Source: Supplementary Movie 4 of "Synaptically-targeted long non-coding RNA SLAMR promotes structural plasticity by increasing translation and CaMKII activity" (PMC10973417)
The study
The authors examine a long non-coding RNA, SLAMR, in rodent hippocampal neurons, including how it behaves in dendrites and whether kinesin motor proteins affect it.

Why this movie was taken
To compare SLAMR in neurons with normal or reduced KIF5C, a kinesin. Cultured primary rat hippocampal neurons (DIV15) were transfected with MS2-tagged SLAMR, the RNA-binding coat protein MCP-RFP, and an shRNA plasmid that also makes eGFP. Red: MCP-RFP, reporting MS2-SLAMR RNA granules. Green: eGFP, marking neurons that carry the shRNA. Four dendrite strips are stacked: the top two are scrambled-shRNA controls (label Scr-shRNA), the bottom two KIF5C-shRNA (knockdown). Live spinning disc confocal; each neuron was recorded for 5 min at about 1 frame per second; playback 30x real time. The file has 254 frames, with no printed clock. Each strip shows about 100 µm of dendrite, more than 10 µm from the cell body; no scale bar, and the direction of the cell body is not marked.

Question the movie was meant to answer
How do the red granules behave over time in the dendrites, and does this differ between control and KIF5C-shRNA neurons?

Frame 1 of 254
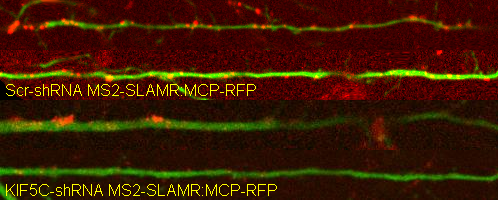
These hippocampal dendrites carry SLAMR as RNA-protein granules, which MCP-RFP makes visible by binding the MS2 hairpins added to the transcript. The eGFP fills the cytoplasm of neurons expressing the shRNA, so it outlines the shaft and fine side processes, some probably filopodia or spines. In other work, neuronal RNA granules recruit kinesin and dynein and travel along dendritic microtubules, whose mixed polarity lets one motor carry cargo either way; granules also spend long periods paused, perhaps tethered near synapses. KIF5C is a kinesin-1 heavy chain, so the experiment asks whether SLAMR granules still move when it is scarce.

At the start, both control dendrites hold many discrete SLAMR granules spread along the shaft, so the RNA has already reached positions well away from the soma. In the first control, several sit in a row near a large, elongated MCP-RFP body, possibly an aggregate or material in a neighbouring process. The knockdown dendrites show fewer distinct granules: one has irregular clumps along the shaft edge, the other only faint puncta. That could reflect poor delivery, but expression and display contrast differ between strips, and two dendrites per condition is few. One frame cannot tell moving granules from anchored ones; displacement along the shaft will.

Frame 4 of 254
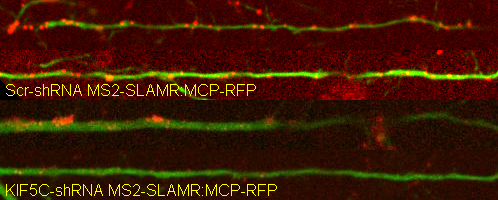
Motors are already carrying SLAMR in a control dendrite while most other granules sit still. In the second control, one granule between the mid-shaft granules and the dim stretch of shaft slides about 3.5 µm in these three seconds, one step per frame, at roughly 1.2 µm/s. A fainter one near the end of the imaged segment moves the same way at about 1 µm/s. In other work, dendritic mRNA particles run at about 1 µm/s in either direction (PMC10946522), so engaged kinesin or dynein explains this better than diffusion. With the cell body's direction unknown and dendritic microtubules of mixed polarity, direction alone does not name the motor.

The remaining control granules keep their order and spacing, probably paused or held by local anchors. In the first knockdown dendrite the large clumps hold their place, and fainter puncta inside the shaft flicker without a path; they may be small RNA particles drifting through focus, or noise. The second knockdown dendrite shows no movement. Three seconds is too short to link that stillness to KIF5C loss, because most control granules are still too.

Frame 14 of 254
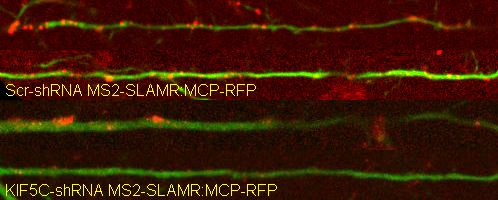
SLAMR transport continues in the second control. Its brighter moving granule travels another 6 µm or so along the shaft, now averaging nearer 0.6 µm/s, and approaches a stationary pair of granules. The fainter one keeps its pace of about 1 µm/s and leaves the imaged segment by about frame 12. Both move the same way, step by step, as cargo on microtubules would. The slowing of the first may reflect fewer engaged motors, an opposing motor, or obstacles in crowded cytoplasm. Most other control granules keep their sites.

The first knockdown dendrite also holds a mobile particle. In its thin far segment a faint punctum stays put until about frame 8, then brightens and shifts roughly 2 µm toward the end of the segment by frame 14, about 0.3 µm/s. That is slower than the control runs but too far and too consistent for jiggling on a tether. Residual KIF5C, another kinesin or dynein could drive it. The large clumps hold position, and the second knockdown dendrite shows no traceable movement.

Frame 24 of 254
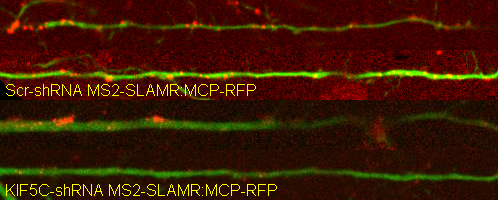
SLAMR moves steadily in the second control and slowly in one knockdown dendrite. The control granule covers another 6 µm or so in ten seconds, reaching and passing a stationary pair of granules without stopping for long. A motor-borne granule can therefore pass parked ones in the same shaft, probably on a different microtubule track. In the first control, one granule of the shaft cluster near the row shifts about 1.5 µm to close up with its neighbours, a short local move rather than a run.

In the thin far segment of the first knockdown dendrite, the punctum noted earlier goes on about 1.5 µm in the same direction, then slows, averaging 0.15 µm/s. Its net direction has not changed since it started, so weak or intermittent motor pulling now seems likelier than free diffusion, although biased drift could still produce it. Its dimming probably reflects movement out of focus. The knockdown clumps do not move, and nothing in the second knockdown dendrite has a path. Both conditions hold some mobile SLAMR, but so far the faster, longer run is in a control.

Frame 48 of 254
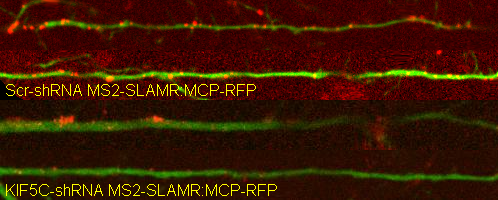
Motor-driven SLAMR transport is now plain in both controls. In the second, the same granule travels a further 13 µm at about 0.5 µm/s. In the first, a faint granule appears in the outer shaft near frame 37 and runs about 14 µm in 11 seconds, away from the large MCP-RFP body, at roughly 1.25 µm/s. Soon after, another leaves the shaft cluster near the row and moves about 3.5 µm the opposite way. A single dendrite thus carries SLAMR in both directions, as mixed-polarity microtubules or opposing kinesin and dynein would allow. A third granule takes a 2 µm step between frames 36 and 40, then waits.

In the first knockdown dendrite the slow punctum pauses until frame 32, then jumps about 2 µm in two seconds, close to motor speed, and reaches the end of the imaged segment. It fades there mainly because it is leaving view. Brief fast steps thus survive in this neuron, through leftover KIF5C or another motor. The clumps stay fixed, and the second knockdown dendrite shows no traceable movement.

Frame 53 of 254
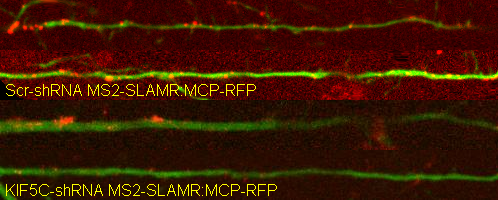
Several control granules are in the middle of journeys during these five seconds. In the second control, the long-running granule advances about 3.5 µm more and nears the large granule on the shaft edge. In the first control, the fast outer-shaft granule completes its run among stationary granules near the thin tip, where it can no longer be told apart from them. The granule that left the shaft cluster slides on into the row beside the large MCP-RFP body, where an extra spot now stands between two resident ones. These two runs seem to end at occupied sites, which could mean that granules share docking places, although such sites are also where a moving spot is easiest to lose.

The great majority of granules have stayed put for close to a minute. In other work, most dendritic mRNA particles rest throughout a one-minute recording (PMC5783941), so this mix of many parked and few running granules is expected. The first knockdown dendrite's clumps remain fixed, its small punctum lies at the very edge of view, and the second shows no convincing displacement.

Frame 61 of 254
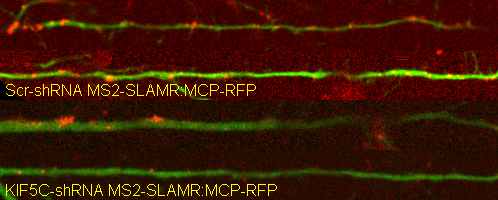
One long SLAMR journey ends and new ones begin in the controls. In the second control, the granule followed since the first frame comes right beside the large granule on the shaft edge by frame 55 and stops being separable; it has covered about 34 µm in 54 seconds, averaging 0.6 µm/s. It may have docked or joined the larger assembly, though simple overlap would look the same. In the first control, the granule that had paused after its 2 µm step sets off again, travelling about 4.5 µm in five seconds back to the shaft cluster. A bright granule farther out, parked for almost a minute, starts to creep away from its site. A long-parked granule can therefore be released, so parking is reversible.

The first knockdown dendrite's clumps stay fixed. The diffuse MCP-RFP patch below its dim segment changes shape without net movement and is probably blurred material in another process, so I would not count it as a SLAMR granule. The second knockdown dendrite again shows only faint puncta without a path. After a minute, sustained runs have been seen only in controls.

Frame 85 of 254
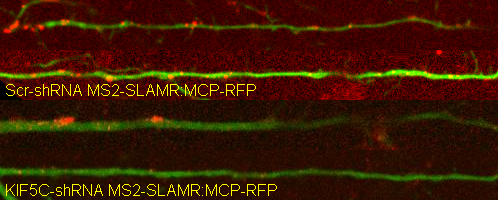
The first control now shows run-and-pause transport clearly. Near frame 62 a granule leaves the shaft cluster and runs about 16 µm away from the large MCP-RFP body at roughly 1 µm/s, passing stationary granules, then parks by about frame 78. Meanwhile the bright granule that had begun to creep farther out moves about 5 µm, waits several seconds, slips back a little, and then advances to join granules about 10 µm from its starting site. Pauses, a small reversal and renewed movement suggest that motors disengage or pull against each other. In other work, dendritic mRNA granules likewise interrupt and restart transport (PMC6639396).

The large MCP-RFP body gradually becomes two lobes as its outer end extends by roughly half a micrometre or a little more. It may be packed granules loosening, although a slow tilt through focus would look similar.

The second control and both knockdown dendrites show only smaller changes: the larger knockdown clump elongates slightly along the shaft edge without leaving its site, and shaft puncta flicker. No knockdown granule has yet made a comparable run.

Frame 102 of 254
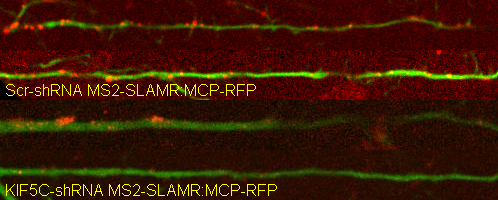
Most SLAMR is parked for these 17 seconds, and the clearest movement is in the knockdown neurons. In the first control, both granules that had just run sit at their new sites, so each was carried between resting places rather than kept in motion. The row beside the large MCP-RFP body keeps its spacing, and that body does not clearly lengthen further.

In the thin far segment of the first knockdown dendrite, a small punctum comes back from the end of the imaged segment and creeps about 3 µm, averaging 0.2 µm/s, before stopping near frame 100. It is probably the one that went the other way earlier, since nothing else lay there. Slow movement in both directions fits brief motor pulls, or diffusion within a stretch of a few micrometres. Near frame 98, a faint granule in the second knockdown dendrite leaves a site where it had been still and shifts about 2 µm, the first traceable displacement there. A faint punctum just outside the first knockdown shaft flickers in place, probably through focus. SLAMR thus still moves in neurons carrying the shRNA.

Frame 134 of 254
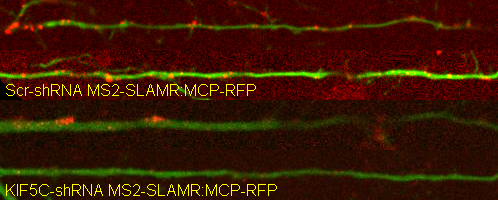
A SLAMR granule in the second knockdown dendrite makes a long, fast run despite the KIF5C shRNA. After hesitating near frame 105, it travels about 20 µm by frame 119 at close to 1.5 µm/s, then slows and stops a few micrometres on by frame 128. This matches control speeds, so a motor must be engaged. Residual KIF5C could do this, as could a related kinesin or dynein: in other work KIF5B and KIF5C share RNA-binding cargo (PMC7028368).

The first control has equally striking runs. The granule parked since frame 78 reverses and travels 19 µm back to the row beside the large MCP-RFP body between frames 104 and 118, at about 1.3 µm/s. Another enters from near the thin tip and covers roughly 26 µm in the same direction by frame 134, at about 1.75 µm/s. In the second control, a granule steps 2 µm, and fainter ones run 5 to 7 µm the other way.

In the first knockdown dendrite, the clumps and the punctum between them keep their sites. Control runs are more numerous, but the single knockdown run is no slower.

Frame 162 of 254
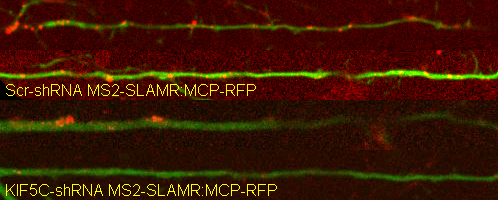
SLAMR keeps moving in three of the four dendrites. In the second control, a granule in the far shaft travels about 13 µm toward the dim stretch between frames 142 and 156 at roughly 0.9 µm/s, and one that had been still for over two minutes sets off from the middle of the shaft, covering about 4 µm. In the first control, a faint granule leaves the row beside the large MCP-RFP body and runs about 10 µm in six seconds. Farther out, a bright granule holds its site until about frame 157; most of its signal then shifts about 1.6 µm back to a neighbouring site. A separate spot becomes distinct roughly 4 µm beyond it near frame 150 and barely moves afterwards, so its origin is unclear and it is not good evidence for a run.

In the second knockdown dendrite, the granule that made the long run now reverses and steps back about 5 µm with pauses. Reversal suggests opposing motors or a switch between oppositely oriented microtubules. The first knockdown dendrite's clumps and its far-segment punctum hold position. SLAMR can thus travel both ways with KIF5C reduced, although far fewer granules do so here than in the controls.

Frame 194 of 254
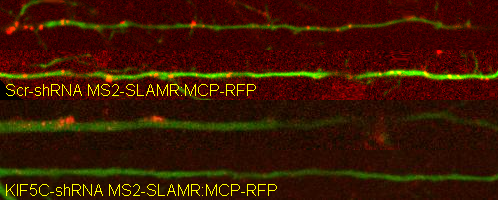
The second control dendrite is now busy with SLAMR traffic. A bright granule becomes distinct near frame 176 on one side of the large shaft-edge granule, passes it within ten seconds and continues about 15 µm by frame 194, averaging 0.8 µm/s. Its position advances frame by frame, so this is one transported particle. The large granule keeps its site as it passes. In the same direction, a granule farther along, probably the one released earlier from mid-shaft, goes on about 9 µm, and another in the far shaft runs about 7 µm away from the dim stretch. Independent granules are thus carried at once.

The first control is quieter: its outer-shaft granules stay within about half a micrometre of their sites.

In the second knockdown dendrite, the granule that had been stepping back covers another 4 µm and parks by about frame 174, some 9 µm short of its farthest point but still about 17 µm from where it began. Transport there has relocated RNA, not just shaken it. In the first knockdown dendrite, the clumps keep their sites and a fine punctum beside the larger one sharpens in place.

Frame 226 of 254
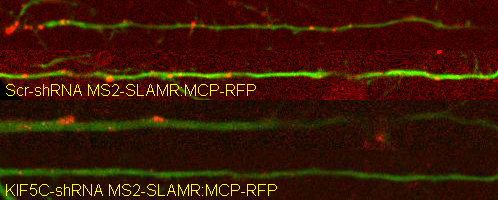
SLAMR granules alternate between parking and short moves in the controls. In the second, the granule that ran past the large edge granule travels about 4 µm more by frame 200, then parks and wanders within a micrometre. In its far shaft, a bright granule that had held one site throughout the recording leaves at about frame 222 and slides 2.6 µm or so along the shaft by frame 226, at roughly 0.6 µm/s. In the first control, a faint granule crosses about 5 µm of mid-shaft between frames 223 and 226, still moving, and another steps 2 µm from the mid-shaft cluster near frame 198. Its outer-shaft granule slips back about 2 µm near frame 207 and recovers over half of that by frame 221, which fits confined diffusion or opposing motors; a neighbour makes a single step of about 0.6 µm.

The knockdown dendrites are still. The granule in the second stays where it parked, and in the first the clumps, the fine puncta and the far-segment punctum keep their sites. Over this half minute every clear displacement is in a control, as expected if KIF5C supports SLAMR movement, but the dim knockdown signal hides small particles.

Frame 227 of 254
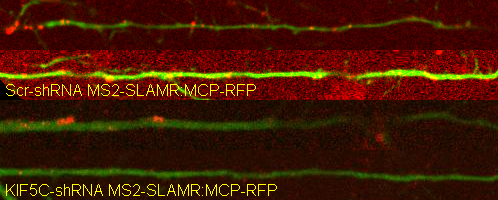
Only two control granules clearly move in this second. The far-shaft granule in the second control completes its slide, shifting about half a micrometre more, and the faint mid-shaft runner in the first control advances a further micrometre or two. Parked granules elsewhere keep their places.

In the second control, MCP-RFP and eGFP signals both rise abruptly, by roughly half and a third, and MCP-RFP rises just as much in the cell-free background. That is a change in illumination, detection or display for this recording alone, not a burst of SLAMR arriving or new coat protein being made, which could not raise two reporters and the background within a second. The brighter baseline hides this dendrite's weaker granules, so their apparent loss is not evidence of departure or disassembly. The large granule on the shaft edge keeps its site.

The first control's row and mid-shaft granules hold their spacing, as do the first knockdown dendrite's clumps, and the second knockdown dendrite shows no clear change. One second adds nothing about KIF5C.

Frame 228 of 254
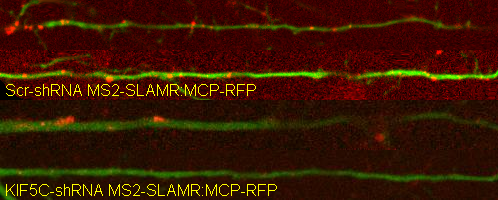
SLAMR granules in the second control prove to have stayed in place through the brightness jump. As the MCP-RFP background returns to its earlier level within this second, granules stand out again along the shaft, including the large one on its edge, with no clear shift from their previous sites. Their return in place supports a change in illumination, detection or display rather than RNA leaving or granules dissolving, since dissolved granules would be unlikely to reassemble at the same spots within a second. The far-shaft granule that has just slid along the shaft is distinct again and has stopped, so its short run has ended in a pause, about 3 µm from where it sat before.

The first control's row and mid-shaft granules hold, while its faint mid-shaft runner is still advancing. The first knockdown dendrite's clumps hold too, and the MCP-RFP patch below that dendrite looks rounder but does not travel. The second knockdown dendrite shows no traceable movement, so KIF5C's role is no clearer from this second.

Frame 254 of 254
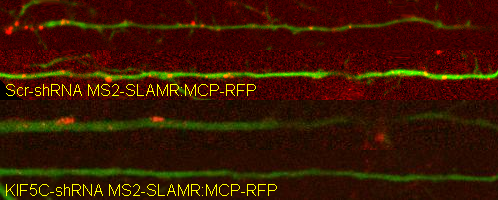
SLAMR transport continues in the controls to the end. In the second, the granule parked since frame 200 departs near frame 233 and runs about 9 µm to a bright stationary granule by frame 246, at roughly 0.7 µm/s, in its original direction. The far-shaft granule that slid away at frames 222 to 227 turns back at about frame 248 and moves nearly 3 µm toward its old site by frame 254, stepping about 0.4 µm each second. Reversal along the same stretch fits opposing motors or oppositely oriented microtubules. In the first control, a granule leaves the mid-shaft cluster and takes a place 5 µm away by frame 235.

The first knockdown dendrite's clumps hold, and the second's relocated granule stays parked. Across about four minutes most granules in both conditions are parked, but runs of 5 to 34 µm recur in both controls, whereas the knockdown dendrites yield one long run and one slow mover. That contrast fits KIF5C supporting how often SLAMR moves. Because the knockdown run was as fast as control runs, the movie does not show that movement requires KIF5C. Most parked granules have dimmed, probably by bleaching or focal drift, so late faint events may be missed.

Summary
SLAMR sits in dendrites as granules that MCP-RFP makes visible by binding the MS2-tagged RNA. Most granules in both conditions stay parked for tens of seconds to minutes, but a minority are carried along the shaft by motors in runs broken by pauses and reversals. In other work, dendritic mRNA particles behave the same way, with most at rest and runs of about 1 µm/s in either direction (PMC5783941, PMC10946522, PMC6639396).

Both controls show repeated runs. In the second, one granule travels about 34 µm in the first 54 s. In the first, one runs 16 µm out at 62–77 s, parks, and returns 19 µm at 104–118 s, while another covers 26 µm at 119–134 s at about 1.75 µm/s. In the second, a bright granule runs about 19 µm at 176–200 s, waits, and goes 9 µm farther at 233–246 s.

In the first knockdown dendrite, clumps stay fixed while one punctum moves about 4 µm out slowly, jumps 2 µm near 32 s and creeps 3 µm back at 84–100 s. In the second, one faint granule runs about 26 µm at 98–128 s, steps back 9 µm by 174 s and parks. Most parked granules end at roughly a third to a half of their starting brightness, probably through bleaching or focal drift.

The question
Granule behaviour is answered: SLAMR granules mostly pause, jiggle within about a micrometre, and now and then run 5 to 34 µm at roughly 0.5–1.8 µm/s, in both directions (frames 1–55, 37–50, 62–77, 104–134, 142–156, 176–200, 233–246). The coat protein alone shows no such runs in the paper's control movie, so the moving spots report the RNA.

The conditions do differ in how often granules run. A search for straight, steady movement found about thirty run segments in the two control dendrites and six in the two knockdown dendrites, all six from two granules. This fits KIF5C supporting SLAMR movement. However, the best knockdown run (frames 98–128) reached control speed, so transport does not stop; leftover KIF5C, a related kinesin or dynein could carry it. Knockdown granules are also fewer and dimmer. Added test spots as bright as that knockdown granule were found every time, but much fainter ones would be missed. Two dendrites per condition cannot establish the size of the effect.

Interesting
1. One control granule ran 16 µm, parked for about 27 s and ran 19 µm back; a far-shaft granule in the other control left its site at 222 s and returned toward it from about 247 s. SLAMR may patrol the dendrite, visiting several sites, rather than being delivered once. I am confident of the reversals, but not of the motors or of which way the cell body lies. Imaging with the soma in view, and blocking dynein, would test it.

2. The second knockdown dendrite's long run raises the possibility that KIF5C loss reduces how many granules reach or leave sites, rather than how well an engaged granule moves. In other work, KIF5B knockdown lowered the number of stationary FMRP granules without impairing the moving ones (PMC7028368). My confidence is low, from one granule. Counting granules and runs in many dendrites, with knockdown checked in each neuron and shRNA-resistant KIF5C rescue, would separate these.

3. The large MCP-RFP body beside the first control dendrite became two-lobed by frame 85 and more separate by frame 254, and clumps on the first knockdown dendrite's edge changed shape without leaving. These could be packed granules loosening or stalled SLAMR assemblies, but reporter aggregates and focus changes are equally possible. My confidence is low. Z-stacks, single-molecule FISH for SLAMR and MCP-RFP without MS2-SLAMR would help.

